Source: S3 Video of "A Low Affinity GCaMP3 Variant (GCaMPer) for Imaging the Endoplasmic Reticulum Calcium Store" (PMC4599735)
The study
The authors build a low-affinity, single-colour calcium sensor placed inside the endoplasmic reticulum (ER) and test it in neuroblastoma cells, rat primary cortical neurons and human stem cell-derived cardiomyocytes.

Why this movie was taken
It tests the sensor in living rat primary cortical neurons during drug treatment. Cells carry AAV-hSYN1-GCaMPer (10.19); the synapsin promoter restricts expression to neurons. Green signal reports calcium in the ER lumen (brighter with more calcium). The cultures sit in a flow chamber at about 27-28 °C and are exposed to repeated rounds of cyclopiazonic acid (CPA), an inhibitor of SERCA, the pump that loads calcium into the ER, with washouts. The associated figure uses two cycles of 25 µM CPA with 30 min washouts. Single panel, widefield. Printed clock, upper left: 0.0 to 75.0 min over 151 frames (about 0.5 min apart). Compound additions are labelled lower right. No scale bar is visible in the first and last frames.

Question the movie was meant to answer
Does the sensor's fluorescence in individual neurons change during CPA exposure and washout, and if so how and when?

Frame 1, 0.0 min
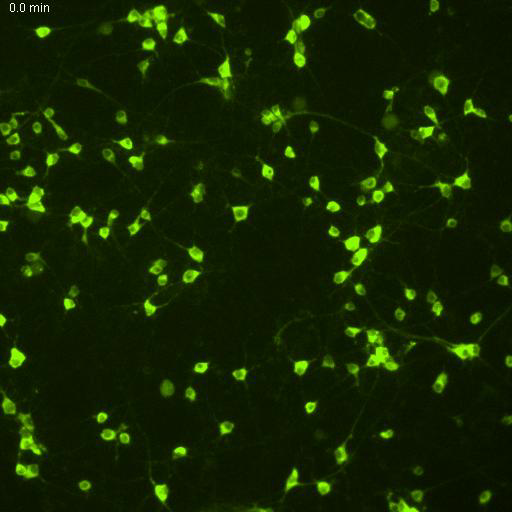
These rat cortical neurons hold their ER calcium stores at rest, with no drug label yet on the frame. In each neuron the ER is a continuous membrane network that surrounds the nucleus and extends into dendrites and axon. SERCA pumps use ATP to drive calcium into its lumen, while calcium constantly escapes through leak pathways and, on stimulation, through IP3 and ryanodine receptors. From other work, resting luminal calcium is typically hundreds of micromolar, thousands of times the cytosolic level, which is why a low-affinity sensor is needed.

GCaMPer fills the cell bodies and leaves a darker nucleus in many of them, as expected for an ER protein. Several neurons also carry weaker signal into tapering processes, where the ER is thinner. The bright somata are consistent with loaded stores, but differences between neurons cannot be read as differences in calcium, because viral expression, cell thickness and focus also set brightness. Each neuron must serve as its own baseline.

CPA will block SERCA and leave the leak unopposed, so the lumen should drain and GCaMPer should dim at a rate reflecting that leak. Because CPA binding is reversible, washout tests whether the pumps can refill the store, and repeated exposure tests whether the cycle is reproducible.

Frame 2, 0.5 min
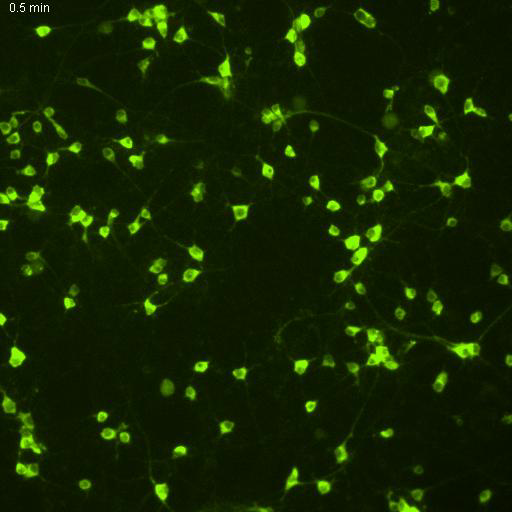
The neurons keep their ER calcium steady over this half minute, with no drug label yet on the frame. GCaMPer signal in the cell bodies, including the tight cluster and the large neuron with the long process, matches the previous frame to within frame-to-frame flicker, and the nuclei remain darker than the surrounding ER. No neuron visibly dims or brightens on its own.

A flat signal fits a store at steady state, in which SERCA uptake probably matches the leak, so that calcium keeps crossing the ER membrane without the luminal level changing. It does not show that the neurons are electrically silent: at one image every 30 seconds, a brief release that refilled within seconds could be missed, and small changes could be hidden in the brightest cells if their signal is near saturation. This stretch begins the baseline against which each neuron's CPA response should be judged.

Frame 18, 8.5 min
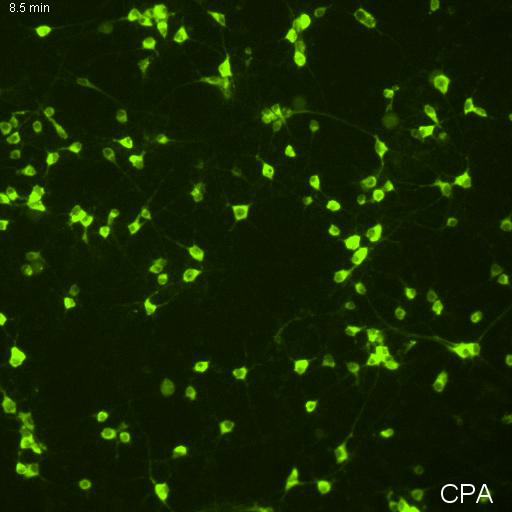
The neurons still hold their ER calcium, although the first CPA exposure has begun. The drug label was absent at 6.0 min and present from 6.5 min, so at 8.5 min it has been on for about 2 min. GCaMPer in most cell bodies, including the isolated polygonal neuron and the main somata of the dimmer cluster joined to a long process, stays within a few percent of its starting level.

One local exception is a small group of bodies where that long process leaves the cluster, whose signal rises by more than half between 0 and 8.5 min. The rise begins before the label, so CPA is an unlikely cause; swelling of the process, a slight shift into focus or a local calcium gain could each explain it.

The flat baseline elsewhere means bleaching or drift is small so far, which will make any later dimming easier to attribute to the drug. The lack of an early fall does not show that SERCA is still working. The flow chamber probably takes time to reach full CPA concentration, and CPA only stops refilling, so the store then empties at the pace of its leak, which is probably slowed at 27-28 °C. A small early loss could also be hidden in the brightest somata.

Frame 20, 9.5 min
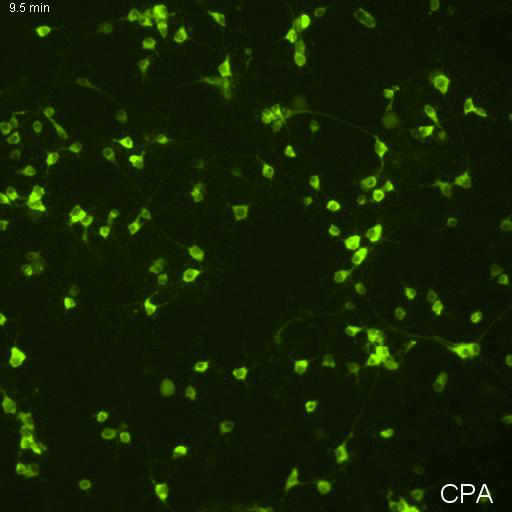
The neurons are now losing ER calcium: with CPA blocking SERCA, the leak is no longer matched by uptake and the stores are draining. GCaMPer dims slightly by 9.0 min and clearly by 9.5 min, about 2.5 to 3.5 min after the label appeared, so the quiet start probably reflected drug arrival and a gradual loss of pump activity.

The decline is uneven. The isolated polygonal neuron and many smaller somata fade strongly, while the brightest neurons in the central chain and cluster change less, though near-saturated signal could mask part of their loss. Leak rate, starting load or local drug arrival could also differ between cells. Dark nuclei now stand out in several bright somata, probably because the surrounding ER signal has come down from saturation.

A few smooth, round bodies without a visible nucleus barely change, which argues against an overall drop in illumination. Somata keep their shape and position, so cell loss or movement does not explain the dimming.

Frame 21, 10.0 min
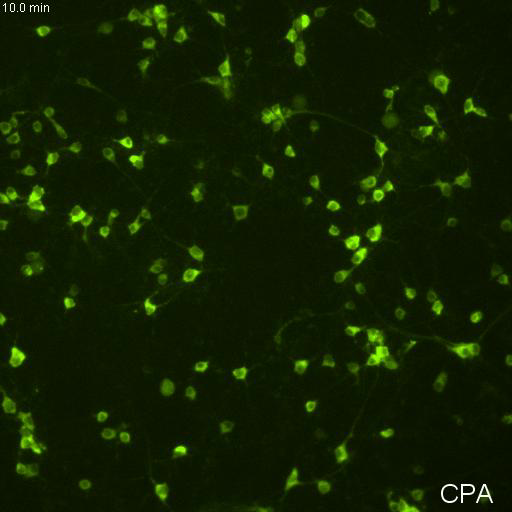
The neurons are emptying their ER stores quickly. With SERCA blocked, the leak goes on draining stores that can no longer refill, and GCaMPer falls by about another tenth of its starting level in this half minute, only somewhat less than in the half minute before, in nearly every soma. The loss deepens in the brightest cells too: the somata of the central chain and the large soma at the base of the long process dim, and their nuclei stand out more clearly from the surrounding ER. This supports the idea that near-saturated signal hid part of their earlier decline, so their apparent delay need not mean a slower leak.

Thin processes fade too, including those of the paired neurons near the chain, which suggests that neuritic ER drains along with the soma, although their weak signal makes this less certain. The smooth round bodies still hardly change. Signal remains in nearly every soma, so the decline has not visibly reached a floor. The calcium leaving the ER is probably being pumped out across the plasma membrane or taken up by mitochondria, which this luminal sensor cannot show.

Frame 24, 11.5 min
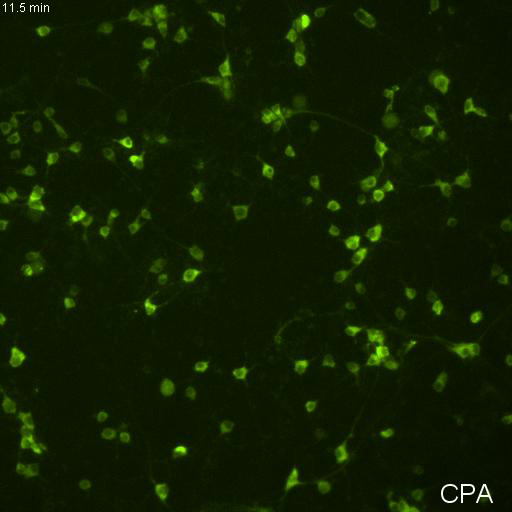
The neurons are still draining their ER stores, but the loss seems to be slowing. GCaMPer falls further in most somata, including the central chain and the paired neurons beside it. Most of this drop is complete by 11.0 min, with little more in the last half minute. Slowing is expected because the leak weakens as the gradient across the ER membrane shrinks. The remaining signal need not be stored calcium, since the sensor probably has some calcium-free fluorescence.

Neighbours drain differently: one soma at mid-field fades markedly while the brighter neuron just beside it keeps most of its signal. At such short range, uneven drug arrival is an unlikely cause, so differences in leak, starting load or sensor saturation fit better. The isolated polygonal neuron, which faded early, hardly changes now and may be near its floor. The smooth round bodies also stay steady, so bleaching or lamp drift does not readily explain the dimming.

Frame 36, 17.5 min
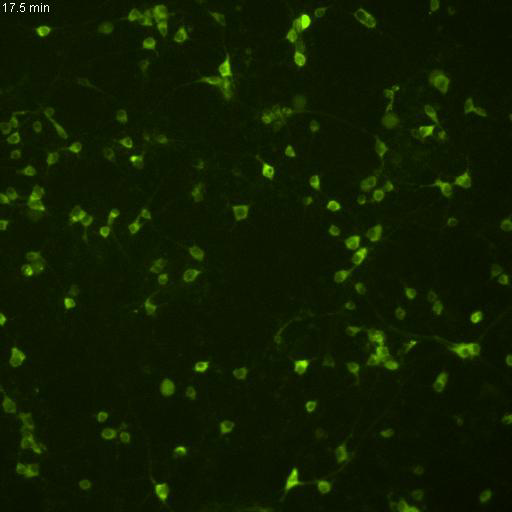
The neurons now split into two groups: some begin reloading their ER while others keep draining. The CPA label is gone by 12.0 min, but dimming continues in many cells for a few more minutes, probably because drug must clear the chamber and come off SERCA before uptake can exceed the leak.

By about 15 to 17.5 min, GCaMPer has risen modestly in the isolated polygonal neuron and in the pair with side processes near the right edge, so their pumps are probably refilling the lumen. Meanwhile the rosette-like cluster at the base of the long process and the triplet beyond that process's far end lose much of their remaining signal. Even within the central chain, one soma fades while its neighbour recovers. Such opposite changes argue against lamp or focus drift.

The polygonal neuron drained early and now recovers early, which may reflect faster calcium turnover; later drainers may have begun with larger stores or saturated sensor. The slowing I noted at 11.5 min therefore did not apply to every neuron.

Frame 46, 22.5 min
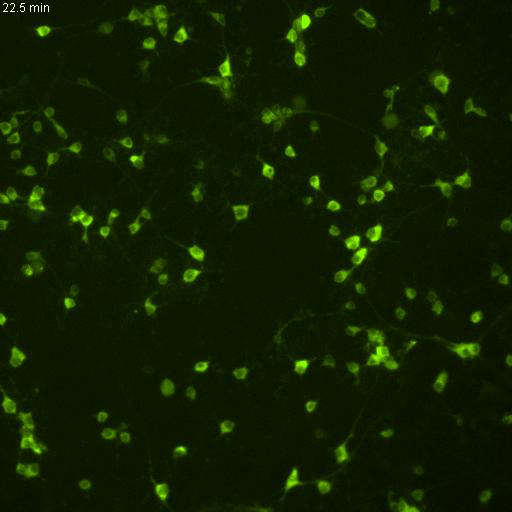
Reloading now dominates: about ten minutes after the CPA label disappeared, SERCA uptake exceeds the leak in many neurons, and their ER is refilling. GCaMPer changes little until about 19 min, then rises in the central chain and in the two neighbouring somata across the open area from it by 20 to 21 min, and keeps climbing to 22.5 min. The isolated polygonal neuron also gains more signal.

The rosette-like cluster, which was still draining earlier, turns around later: two or three of its somata brighten clearly by 22.5 min while an adjoining one stays dim. Its late loss was therefore reversible, and its pumps probably recovered on a delay. Several scattered neurons and the smooth round bodies hardly change, which argues against lamp or focus drift.

Sustained refilling needs a calcium supply, probably entry across the plasma membrane, perhaps through store-operated channels, but this luminal sensor cannot identify the route.

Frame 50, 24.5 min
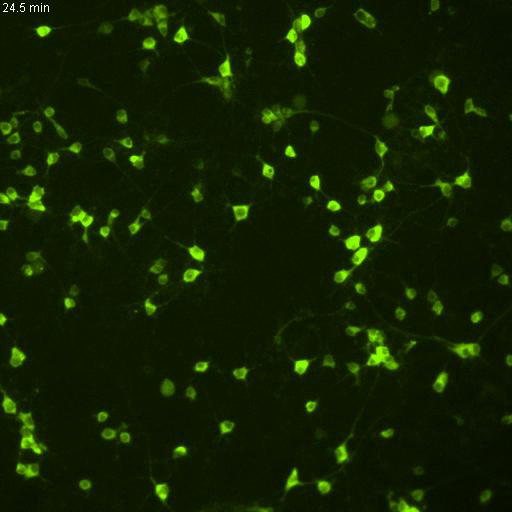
The neurons are now refilling their ER at the fastest pace so far: SERCA uptake far exceeds the leak, and the typical soma regains about a fifth of its starting GCaMPer signal in these two minutes, several times the average rate of the preceding five. The central chain and the two somata across the open area brighten strongly, and the isolated polygonal neuron gains about half again over its level at 22.5 min. The acceleration probably reflects more pumps becoming free of CPA while stores are still low, so that little calcium leaks back out.

In the chain, the ER signal is now so strong that the dark nuclei are harder to see, the reverse of their appearance during draining. Sensor or camera saturation may therefore soon hide further loading in these cells. The rosette-like cluster also gains signal in most of its somata, so its delayed recovery is catching up. Some processes, such as the one descending from a neuron above the chain, become easier to follow, which suggests that neuritic ER is reloading along with the soma.

Recovery remains uneven: the neuron with the thick process near the right edge barely gains, perhaps because its pumps or calcium supply recover more slowly. The smooth round bodies do not brighten, so a lamp change does not explain the rise.

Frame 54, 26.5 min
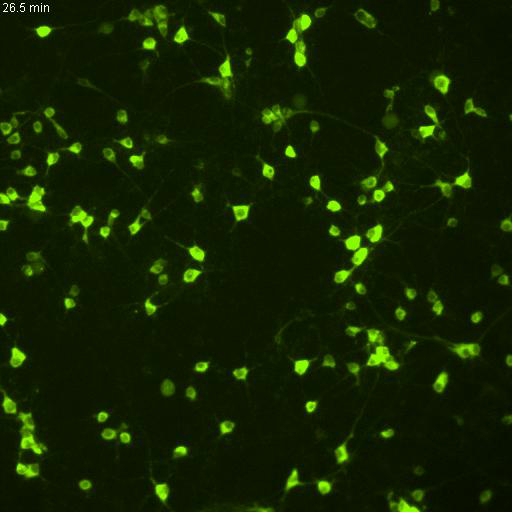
The neurons are still reloading their ER briskly, only a little more slowly than in the previous two minutes, and the typical soma has now regained about the GCaMPer signal it had before CPA. The isolated polygonal neuron, whose nucleus is still visible, and the lowest soma of the central chain climb clearly, as do the rosette-like cluster and a large neuron near the left edge. The upper two somata of the chain are now almost uniformly bright, so further filling there would be hard to see, and their apparent slowing cannot be read as a full store.

A continued rise at a signal near the starting level shows that uptake still exceeds the leak, so this is not yet a new balance. A fuller store should leak faster and high luminal calcium should slow SERCA, which would be expected to bring the rise to an end.

Several thin processes are easier to follow, consistent with neuritic reloading, although slightly sharper focus could contribute. The dim trio of cells near the field edge and the smooth round bodies barely change, so recovery remains cell-specific.

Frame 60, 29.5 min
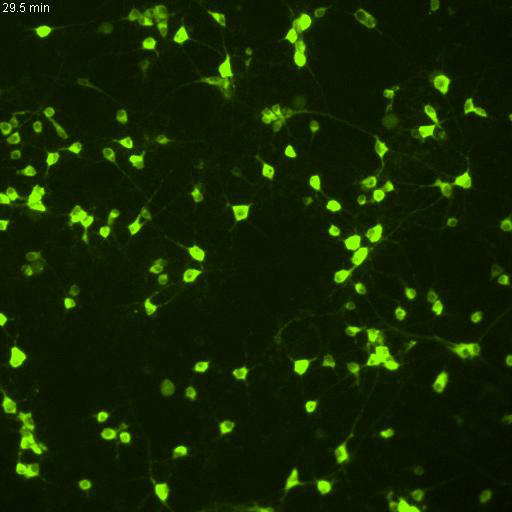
The neurons are filling their ER past the level they began with: the typical soma's GCaMPer signal is now about a tenth above its pre-CPA baseline, although the rise has slowed to less than half its fastest rate. The isolated polygonal neuron, which is not fully saturated, shows this excess as well, so it is not only a display effect. The overshoot could mean that calcium entry stimulated by the empty store continues while the pumps recover, but a change in the sensor or focus is not excluded.

One large neuron near the left edge reloads later than the central chain, by roughly three minutes. Its soma brightens steadily from about 22.5 min and levels off by 29 min, turning from patchy to near-uniform as its signal approaches saturation. The rise takes several minutes, as in its neighbours, so it needs no sudden burst of calcium entry. Near-saturation hides whether loading continues.

Elsewhere, the neuron with a tall apical process and the rosette-like cluster still gain, and the neuron with the thick process near the right edge climbs slowly. The smooth round bodies do not brighten, which argues against a lamp change. Each neuron thus refills on its own schedule.

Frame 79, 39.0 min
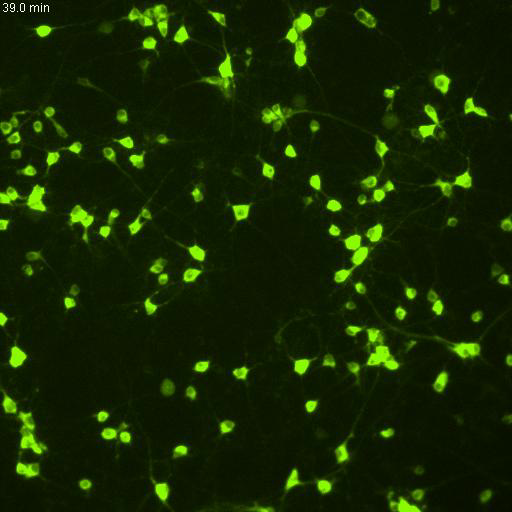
Most neurons settle onto a refilled ER store whose GCaMPer signal stands about a fifth above the pre-CPA level. The rise continues slowly until about 35 min and then flattens, so SERCA uptake and leak are probably close to balance again. The excess also appears in cells that are far from saturation, and the smooth round bodies have dimmed slightly rather than brightened, so a lamp change does not explain it. After a depletion, overfilling could come from lingering store-operated entry or stronger pumping; in rat cortical neurons such entry is known to refill the ER (PMC5078690).

The slowest reloader is the neuron, or closely apposed pair, with the long, thick process near the right edge. Its soma brightens throughout these nine minutes and is still rising, and the process becomes easier to follow, consistent with luminal calcium recovering in both soma and neurite.

One diffuse, round member of the dim trio near the left edge fades over about two minutes, between 32.5 and 34.5 min, and does not return, leaving a small bright speck beside its two intact companions. Losing the whole body rather than its ER signal alone suggests that its membrane became leaky and the sensor escaped, perhaps in an already unhealthy cell. With no new CPA label yet, this plateau serves as the baseline for the next exposure.

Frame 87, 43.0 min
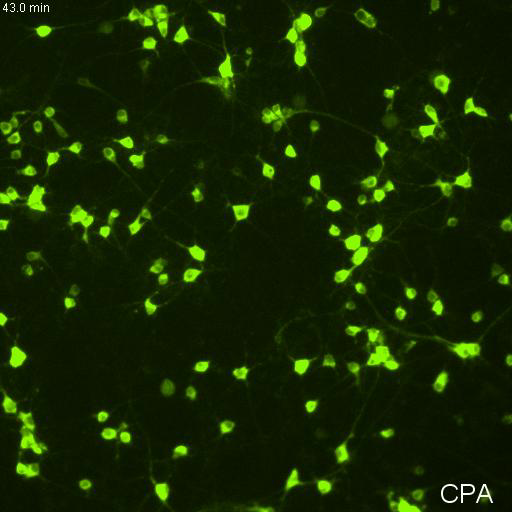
The neurons still hold their refilled ER stores, although the second CPA exposure has begun: the label is absent at 41.0 min and present at 41.5 min, so it has been on for about 1.5 to 2 min. GCaMPer in the central chain, the isolated polygonal neuron, the rosette-like cluster and the late-reloading neuron with the thick process changes no more than the usual flicker.

This quiet start matches the first exposure, when clear dimming came about 2.5 to 3.5 min after the label, so it says nothing yet about whether the stores resist the drug. CPA is probably still building up in the chamber and inside the cells, and any early loss would be small or, in near-saturated somata, hidden. The steady signal just before and after the label gives each neuron a fresh baseline. If SERCA had truly recovered and refilled the stores, they should soon drain again.

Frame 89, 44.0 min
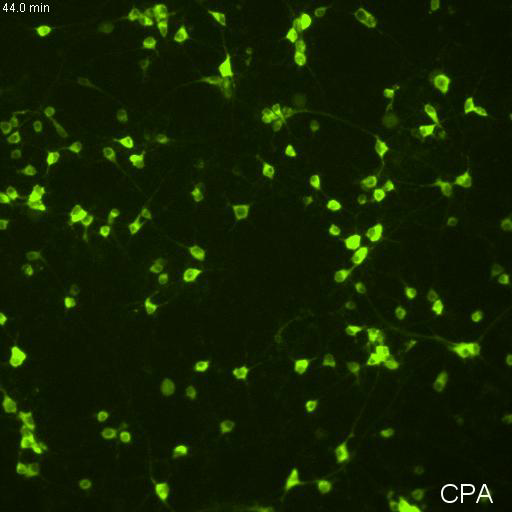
The neurons are draining their ER stores a second time: CPA has again blocked SERCA, and the leak now runs ahead of uptake. GCaMPer dims in nearly all somata by 43.5 min and strongly across the culture by 44.0 min, about 2 to 2.5 min after the label appeared, slightly sooner than in the first exposure. The similar delay fits drug arrival and gradual pump block. Renewed loss also shows that the signal regained during washout depended on working SERCA, so the first block was at least partly reversible.

The isolated polygonal neuron fades early again, its nucleus reappearing within the dimming ER, which supports a cell-intrinsic cause such as a fast leak. In the central chain, nuclei re-emerge in several somata while the brightest stays nearly uniform, as does the late-reloading neuron near the left edge; saturation could hide their losses. Thin processes weaken too. The smooth round bodies hold steady, arguing against a lamp change.

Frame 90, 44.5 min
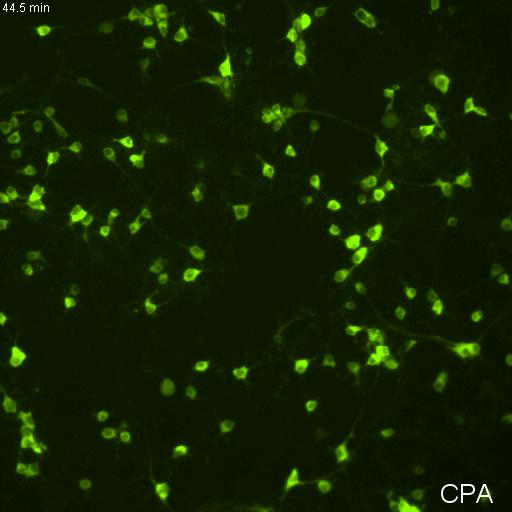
The neurons keep draining their ER: SERCA is still blocked, and another half minute of leak lowers GCaMPer a further step in many somata. The loss now reaches the large, late-reloading neuron near the left edge. Its lower half dims and a darker, probably nuclear, area emerges, while its upper part stays near-uniform. This supports my suspicion that saturation hid its earlier decline. The uneven fading need not mean separate calcium stores, because thicker ER beside the nucleus could stay saturated longer, or two cells could overlap.

The two somata across the open area from the central chain also fade, with clearer nuclei, and the paired neurons near them lose signal in both somata and processes. These cells refilled during washout, so the calcium they regained is again leaking away. The smooth round body nearby changes little and the somata hold their positions, so lamp drift or movement is an unlikely cause. Signal remains in nearly all somata, and no floor is evident yet.

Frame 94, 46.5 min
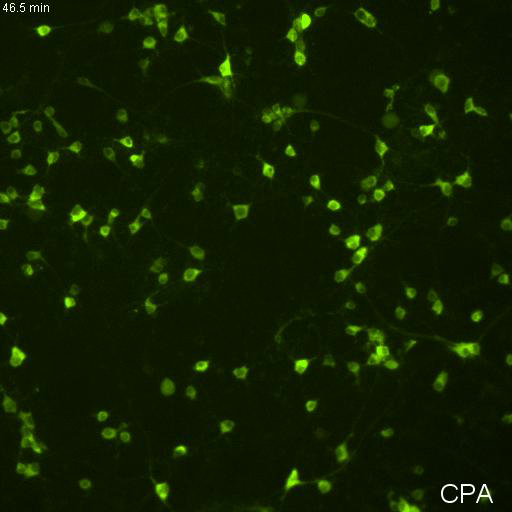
The neurons go on draining their ER under CPA, but this second depletion is shallower than the first. Five minutes after the label appeared, the typical soma keeps about 60% of its original GCaMPer signal, compared with about 45% at the same point in the first exposure. Much of the extra loss in these two minutes is in cells that had fallen least: the brightest somata of the central chain, where nuclei are now clearer, the upper part of the large neuron near the left edge and the compact cluster below the chain. This fits saturation having hidden the earlier part of their decline.

The isolated polygonal neuron levels off again, but clearly above its first-round minimum, so it has not simply reached the sensor's floor. Some uptake probably persists and meets the leak at a higher level, since CPA can weaken SERCA in a graded way rather than abolish its activity (PMC13190474). Fuller starting stores, more calcium entry or less effective drug could each contribute. The neuron with the tall apical process loses little and then levels off. The neuron with the thick process has lost more than a third of its signal and is steady since about 45.5 min, also above its first-round low. The smooth round bodies stay steady, arguing against lamp drift or bleaching.

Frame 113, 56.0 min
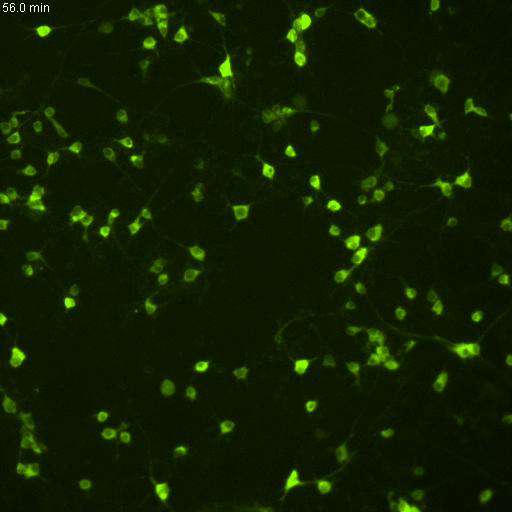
The neurons split again during washout: some are already reloading their ER while others are still draining. The CPA label is gone by 47.0 min, and the early drainers turn around within about one to two minutes. GCaMPer rises in the isolated polygonal neuron, in two small somata between it and the central chain, in the neuron with the tall apical process and in parts of the chain from about 48 min. Most of this gain is made by about 53 min, and then it nearly stalls well below the earlier plateau. Partial pump recovery that balances the leak at an intermediate level would produce such a pause.

Other cells keep losing signal: the rosette-like cluster and its long process, the triplet beyond the far end of that process and the brightest soma of the compact cluster below the chain, with much of the loss by about 51 min. Across the open area, the upper of two neighbouring somata brightens while the lower has faded, so a lamp or focus change cannot explain both.

The rosette and triplet also drained late in the first round. This repetition favours lasting cell differences, probably in leak, store size or SERCA recovery, although a reproducible local difference in drug washout remains possible.

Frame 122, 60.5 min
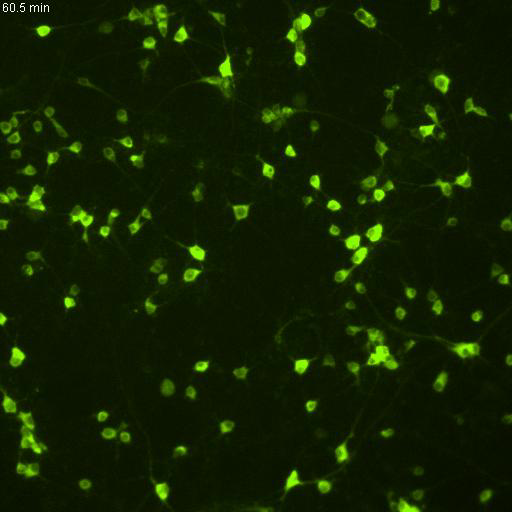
Reloading now spreads to the cells that had drained late: about 10 to 13 minutes after the CPA label disappeared, SERCA uptake clearly exceeds the leak in many of them. The onsets are staggered. The upper-right soma of the central chain is already climbing by 56 min and rises steeply until 58 min, and the upper of the two somata across the open area accelerates from about 56.5 min. The lower one, which had been draining, follows from about 57.5 min, so its loss was reversible. The compact cluster below the chain climbs steadily through the same window. As the upper chain somata brighten, their nuclei fade into near-uniform ER signal, so saturation may soon hide further filling.

The rosette and the clustered cells near the lower left edge also gain signal. The isolated polygonal neuron, which had partly reloaded earlier, still barely changes, and the smooth round bodies stay flat, which argues against a lamp change.

Renewed refilling suggests that the second block is also at least partly reversible. The similar but not simultaneous onsets could reflect shared drug clearance or network-driven calcium entry, but this sensor cannot separate them.

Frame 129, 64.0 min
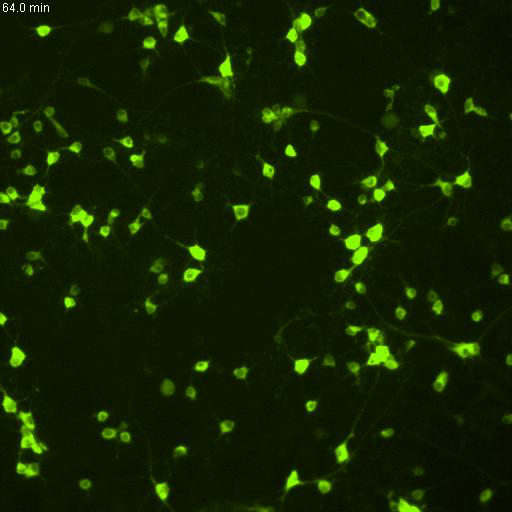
The neurons keep reloading their ER as the second washout continues: recovering SERCA still outpaces the leak, and GCaMPer rises gradually over these three and a half minutes. The central chain and the lower of the two somata across the open area brighten, and the chain's third soma becomes almost uniform by about 62 to 63 min, so saturation again limits what it can report. The isolated polygonal neuron, nearly flat in the last interval, now gains modestly, yet its nucleus stays visible, making it a better gauge of continued filling.

Large somata near the left edge brighten, though one keeps a dimmer lower part, and the compact cluster below the chain climbs further. The rosette brightens in several members and its long process becomes easier to follow, consistent with ER reloading in soma and neurite together. Its late loss in this round was therefore reversible too, as in the first.

Dim scattered cells and the smooth round bodies barely change, which argues against a lamp change and keeps recovery cell-specific.

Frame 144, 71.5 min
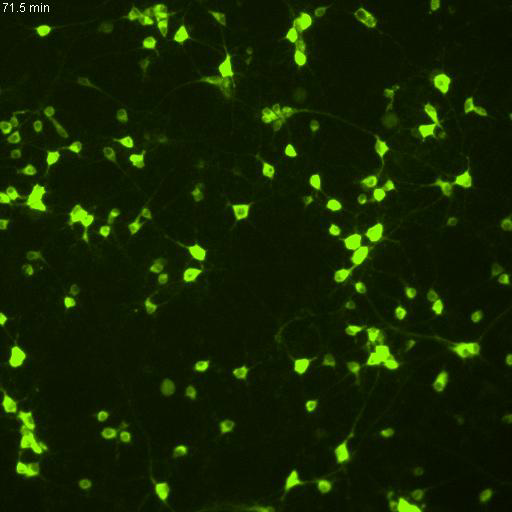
The neurons finish most of their second reloading and settle toward a plateau: by 71.5 min, about 24 minutes after the CPA label disappeared, SERCA uptake and leak are probably close to balance again in most cells. GCaMPer in the typical soma gains about another tenth of its starting level over these seven and a half minutes, most of it by 68 min, and then slows sharply.

The isolated polygonal neuron is the more useful gauge, because its nucleus is still visible and its soma is not fully saturated. It brightens by about a fifth, mainly before 68.5 min, and then flattens, so the plateau is not only a saturation effect. It stops clearly below the level it held before the second CPA exposure. The rosette and its long process gain too, while the upper chain somata change little because they were already near saturation. The neuron with the thick process is still climbing slowly, again among the last to refill.

The large neuron near the left edge brightens most between 64 and 66 min and then looks uniform, as does a large soma farther down that edge. Late filling there in both rounds could reflect a lasting cell property, although near-saturation makes its exact timing uncertain.

